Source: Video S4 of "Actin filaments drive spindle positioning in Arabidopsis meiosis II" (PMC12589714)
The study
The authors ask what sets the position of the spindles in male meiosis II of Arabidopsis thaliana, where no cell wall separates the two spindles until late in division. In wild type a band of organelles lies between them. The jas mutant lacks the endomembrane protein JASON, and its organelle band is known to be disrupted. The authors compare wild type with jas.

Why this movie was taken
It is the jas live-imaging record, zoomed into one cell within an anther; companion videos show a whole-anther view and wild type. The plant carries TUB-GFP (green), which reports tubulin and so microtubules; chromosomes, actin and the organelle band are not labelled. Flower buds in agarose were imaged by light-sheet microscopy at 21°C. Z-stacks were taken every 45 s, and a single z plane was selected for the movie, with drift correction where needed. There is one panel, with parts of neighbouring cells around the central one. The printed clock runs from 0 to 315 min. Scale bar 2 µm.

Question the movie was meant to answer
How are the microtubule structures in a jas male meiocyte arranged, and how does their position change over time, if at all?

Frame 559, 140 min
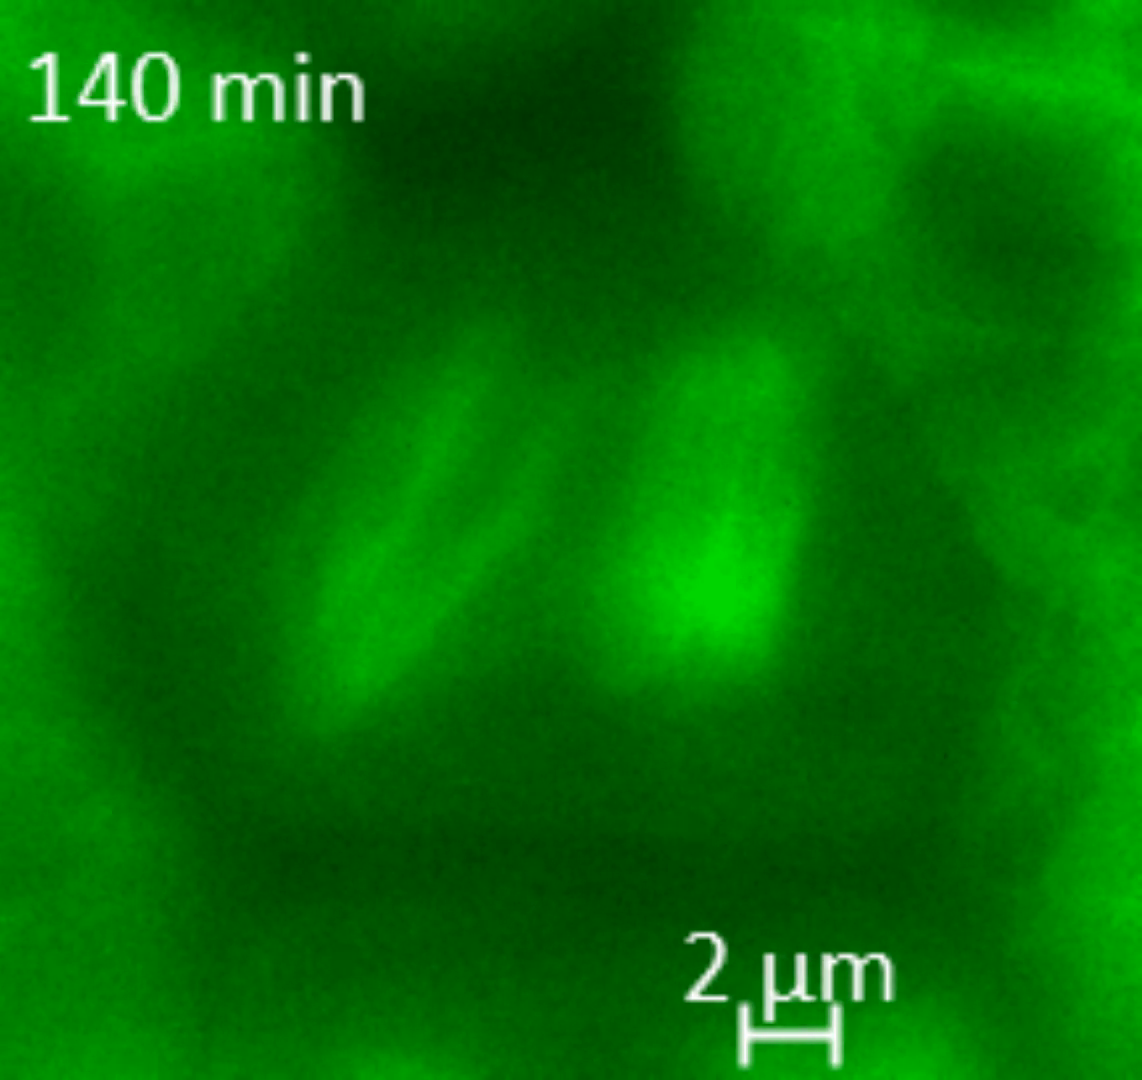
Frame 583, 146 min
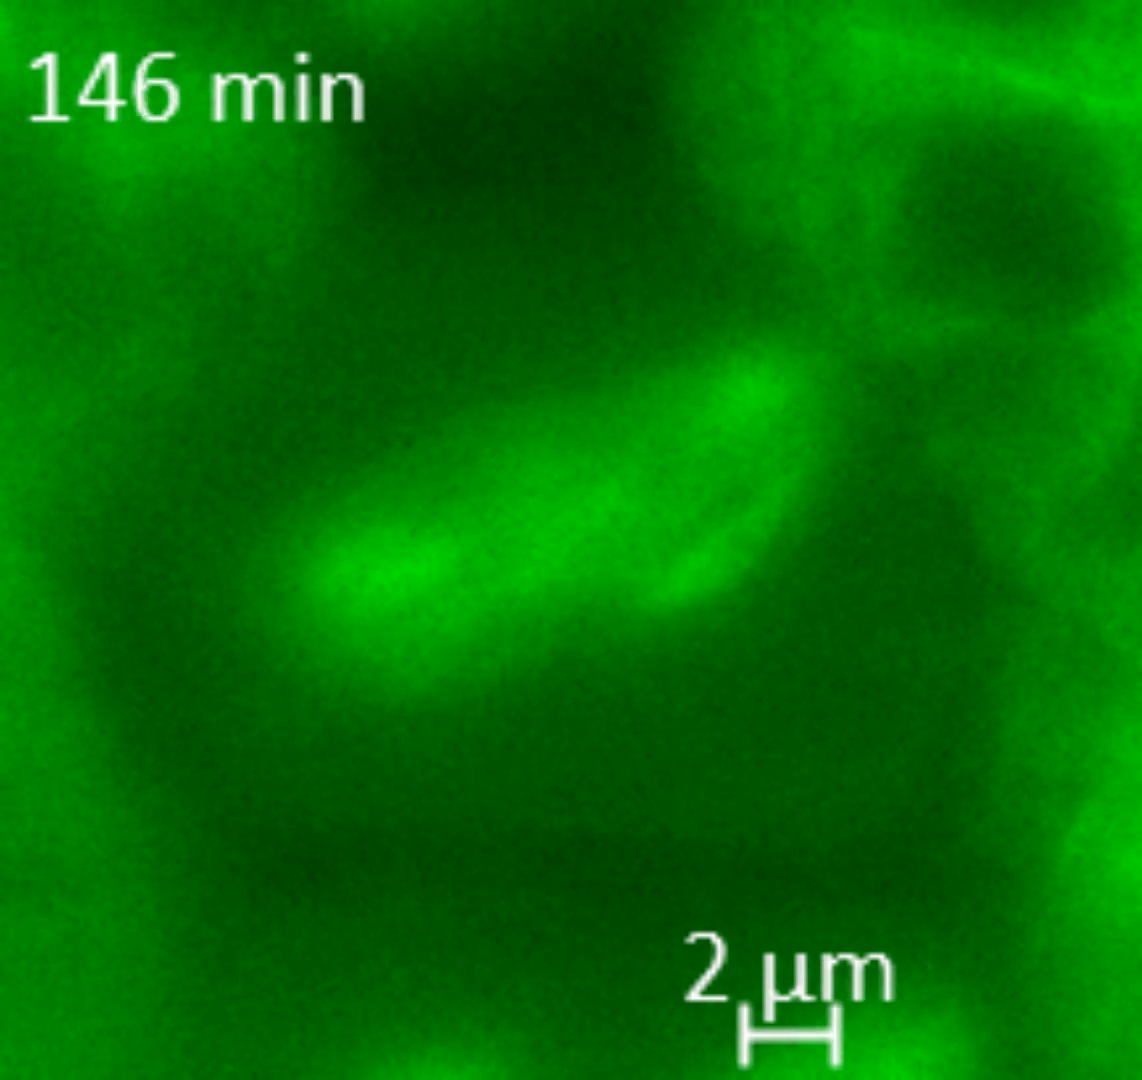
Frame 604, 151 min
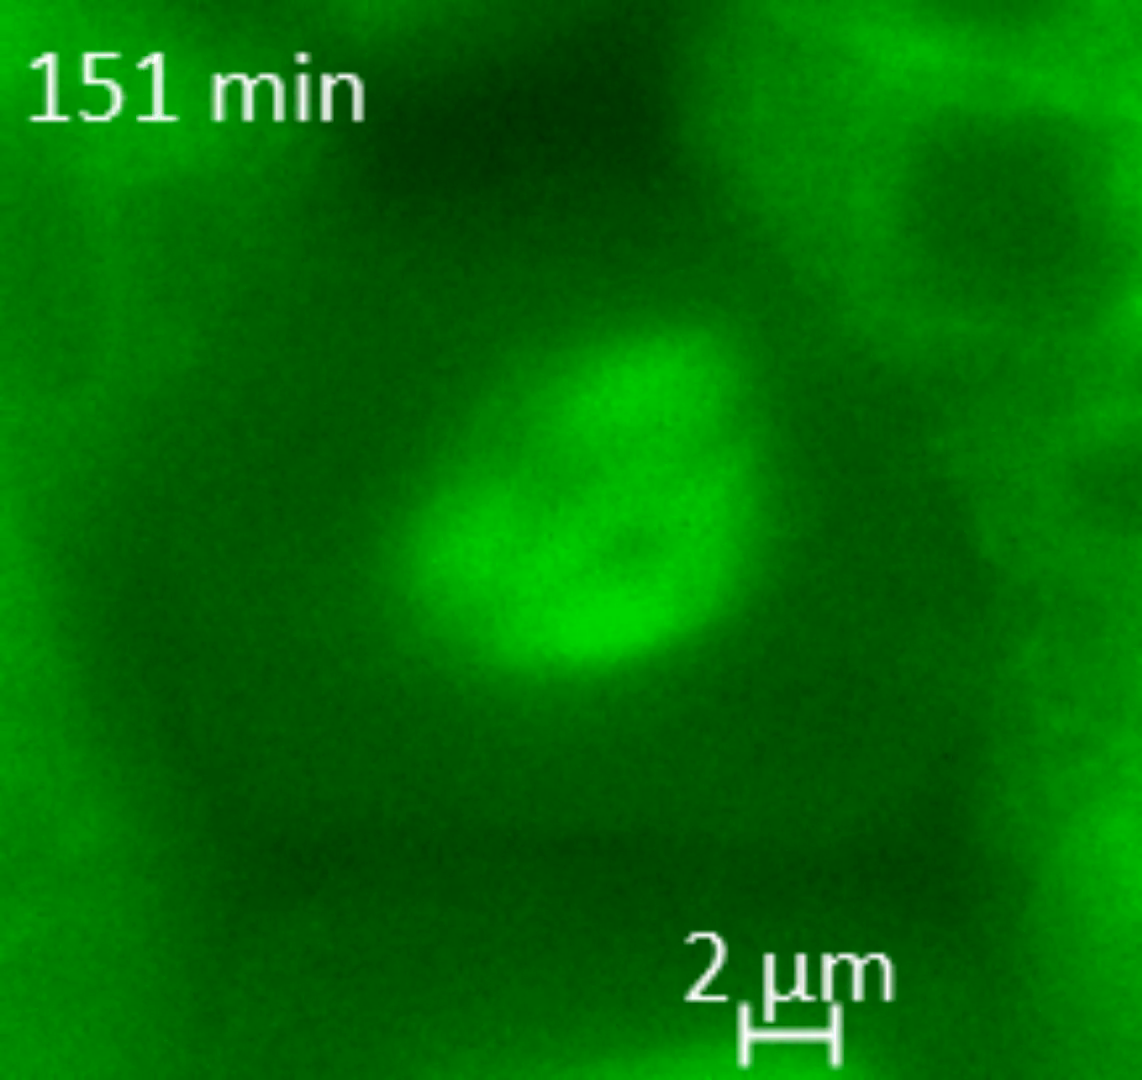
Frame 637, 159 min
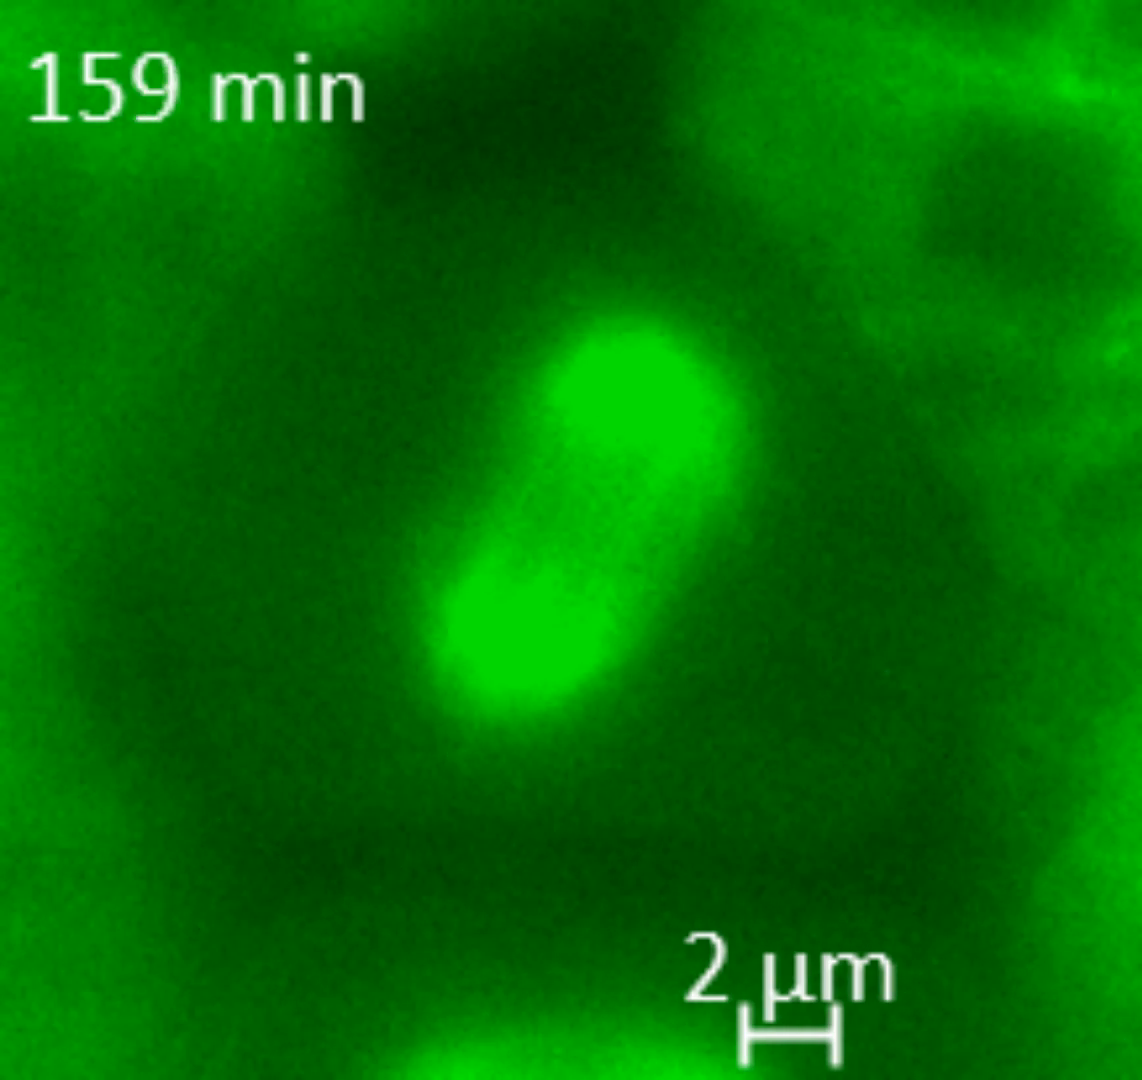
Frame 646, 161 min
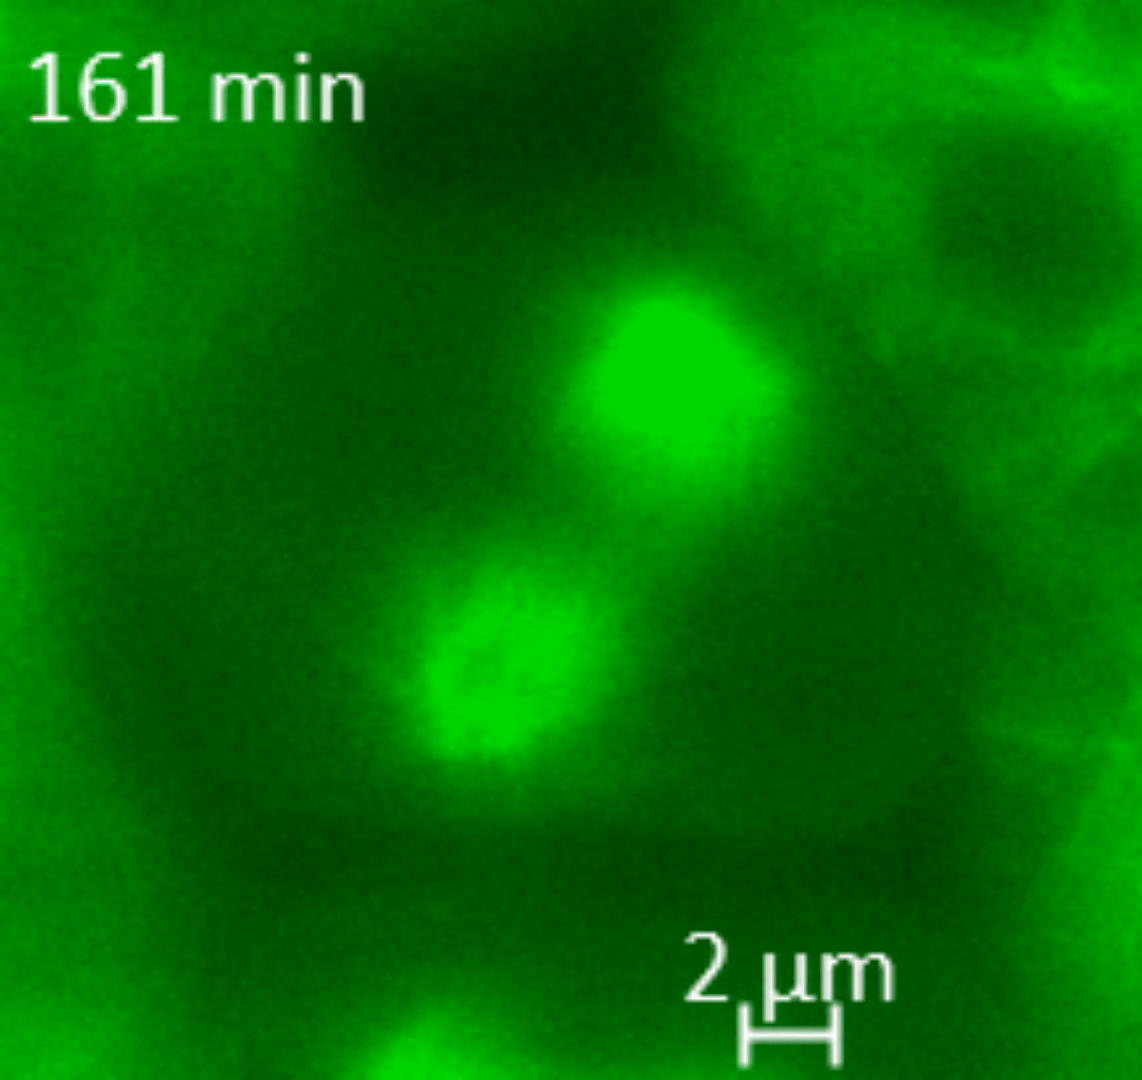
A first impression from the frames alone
The shared spindle settles near the average of the two original spindles after a diagonal detour. At 140 min two spindles lie side by side. At 146 min the joined array runs diagonally, from the outer pole of one to the opposite pole of the other, roughly 25 degrees from the meiosis I axis. By 159 min it is bipolar at roughly 60-65 degrees. By eye, its two dense ends lie near the midpoints between the paired upper tips and paired lower tips seen at 140 min. The notes track fusion and pole reduction but do not connect the final axis to the starting geometry. Inference: like-side poles finally pair, so the diagonal state is a detour. If each new pole then collects one chromatid set from each original spindle, the products would resemble parallel-spindle unreduced cells; a lasting diagonal join could partition chromosomes differently.

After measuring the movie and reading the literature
Merged plant spindles do not follow one axis
In one jas pollen mother cell two second-division spindles merge through a slanted array into one spindle lying roughly along their shared original direction, but in the one other merging cell that could be measured the merged spindle lies about 75 degrees away from that direction.

The tests that matter most, 3D tracking of all four poles and labelled chromosomes, cannot be run on these single-plane tubulin movies. The one that could, a second fusing cell, went against the proposed rule.

In Arabidopsis male meiosis the two second-division spindles share one cytoplasm. In jas, which lacks an intact organelle band, they approach and can fuse. The finding says the fused spindle settles near the average of the two originals after a diagonal detour.

In the filmed cell this is roughly what is seen. Spindles at about 59 and 72 degrees (139.5 min) become one 12.6 um array at 22 degrees (145.5 min), then a rounder body, then a spindle at 55-63 degrees. Its tips lie 0.7-1.7 um from the original tip midpoints, closer than the other four predictors. The match is soft: slightly earlier starting frames give errors up to 2.6 um, the midpoint line overshoots (67-78 degrees), the average drifts from 91 to 58 degrees with the minute chosen, and the left spindle's own angle fits too. The lower foci appear to merge; upper poles are lost at frames 592-604. Like-side pairing is plausible, untested.

The anther-wide jas movie shows the same cell and, below it, a second. There spindles at 45 and 103 degrees meet tip to tip, open into a 13.7 um line, shorten to about 8 um and lie at 0-2 degrees, some 75 degrees from the acute average. So the rule holds in 1 of 2 measurable fusions, and the end-to-end state was the destination in the other. A third cell stays a V and divides tripolar. WT frames viewed show no fusion. The second cell's left spindle may tilt in z, and near-perpendicular axes have two averages.

What sets the axis is open. Contact angle differs (18 against 92 degrees), but so does cell shape: cell 2 is elongated along its final axis, while cell 1 is nearly isotropic. Two cells cannot separate these, and the non-fusing V counts against contact angle alone.

The genetic inference is unsupported here because chromosomes are unlabelled. If sisters attach to opposite poles of the single spindle, each product gets one chromatid of each homologue whatever the axis (inference). Atps1 diploid pollen, from parallel and fused spindles, were all heterozygous at centromeres in the sample tested.

The source reports fusion and plots only distance. The nearest opened paper shows one live spindle fusion in maize, by jack-knife. What is left as new is small: two jas fusions in one anther ending on different axes relative to their starting spindles.

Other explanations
1. Like-side pole pairing in cell 1 (about 50%); as a general rule about 10-15%. For: the two lower foci appear to converge between frames 589 and 613; midpoints are the best predictor. Against: at frames 592-604 a focus brightens at the top while the right-hand focus slides down the flank, so upper pole identity is lost; cell 2 does not follow it.
2. Contact angle selects the route (about 35%). For: 18 deg contact turned toward the shared axis, 92 deg contact stayed end-to-end. Against: a third cell with a V of about 112 deg did not fuse into one bipolar spindle before anaphase.
3. Cell shape sets the axis (about 30%). For: by intensity watershed before fusion cell 2 is elongated along 1-3 deg (aspect 1.31-1.36), close to its final 0-2 deg. In cell 1 the outline is nearly isotropic (aspect 1.09-1.11, axis 156 deg), giving no prediction. Outlines by gradient disagree, and outlines at 154-160 min are contaminated by spindle glow.
4. Final poles inherited from one spindle (about 15%). For: the left spindle's angle equals the final one. Against: its tips are 2.4-4.9 um away.
5. Jack-knife as in maize (about 15% cell 1, under 10% cell 2). For: left-upper end meets the right spindle's lower half at 141-143 min. Against: lower foci appear to merge with each other; cell 2's V opens to a line.
6. Artefact (under 10%). S3 shows the same cell with fused-phase angles within about 5 deg, but this is the same event, not independent. Tilt in z remains possible.

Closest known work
Nearest, opened: PMC9031645, live maize meiosis. In one meiosis I cell two spindles fused by a jack-knife into parallel alignment, then one bipolar spindle before anaphase; in tripolar spindles the poles with the smallest separating angle always merged. Same: live fusion of two acentrosomal plant spindles with realignment. Differs: maize, meiosis I, one fusion. Left as new: two jas meiosis II fusions in one anther with different final axes relative to the originals.
PMC2581889 (opened): Atps1 parallel, fused and tripolar meiosis II spindles in fixed Arabidopsis; diploid pollen tested were all heterozygous at centromeres. Same end states; no time course.
PMC10933213 (opened): potato JASON-related genes, fused MII plates; states that AtJAS or AtPS1 loss gives FDR pollen, citing De Storme & Geelen 2011 (original not opened).
PMC2582683 (opened): parallel spindles equivalent to FDR.
PMC12589714 (source, opened): fusion and distance, not axis.
PMC6559805 (not opened): Arabidopsis live meiosis method, search hit only.

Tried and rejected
Pole tracking by difference-of-Gaussian peaks: upper identities lost at frames 592-604. Unmasked registration returned zero, masked used. Three thresholds in S3: cell 1 and cell 2 angles stable within about 5 deg once joined, with exceptions at contact frames where the spindles merge or split by threshold (cell 1 at 140 and 142, cell 2 at 147 min). In S3 the left spindle at 138 min reads 32 deg against 63 in S4, a segmentation failure on a dim object. Cell shape by watershed: usable only before fusion and only with the intensity landscape; my earlier by-eye view that cell 1 is clearly wider than tall is withdrawn. A fourth S3 pair fuses to a round blob, axis not readable. WT viewed as frames only, not measured.

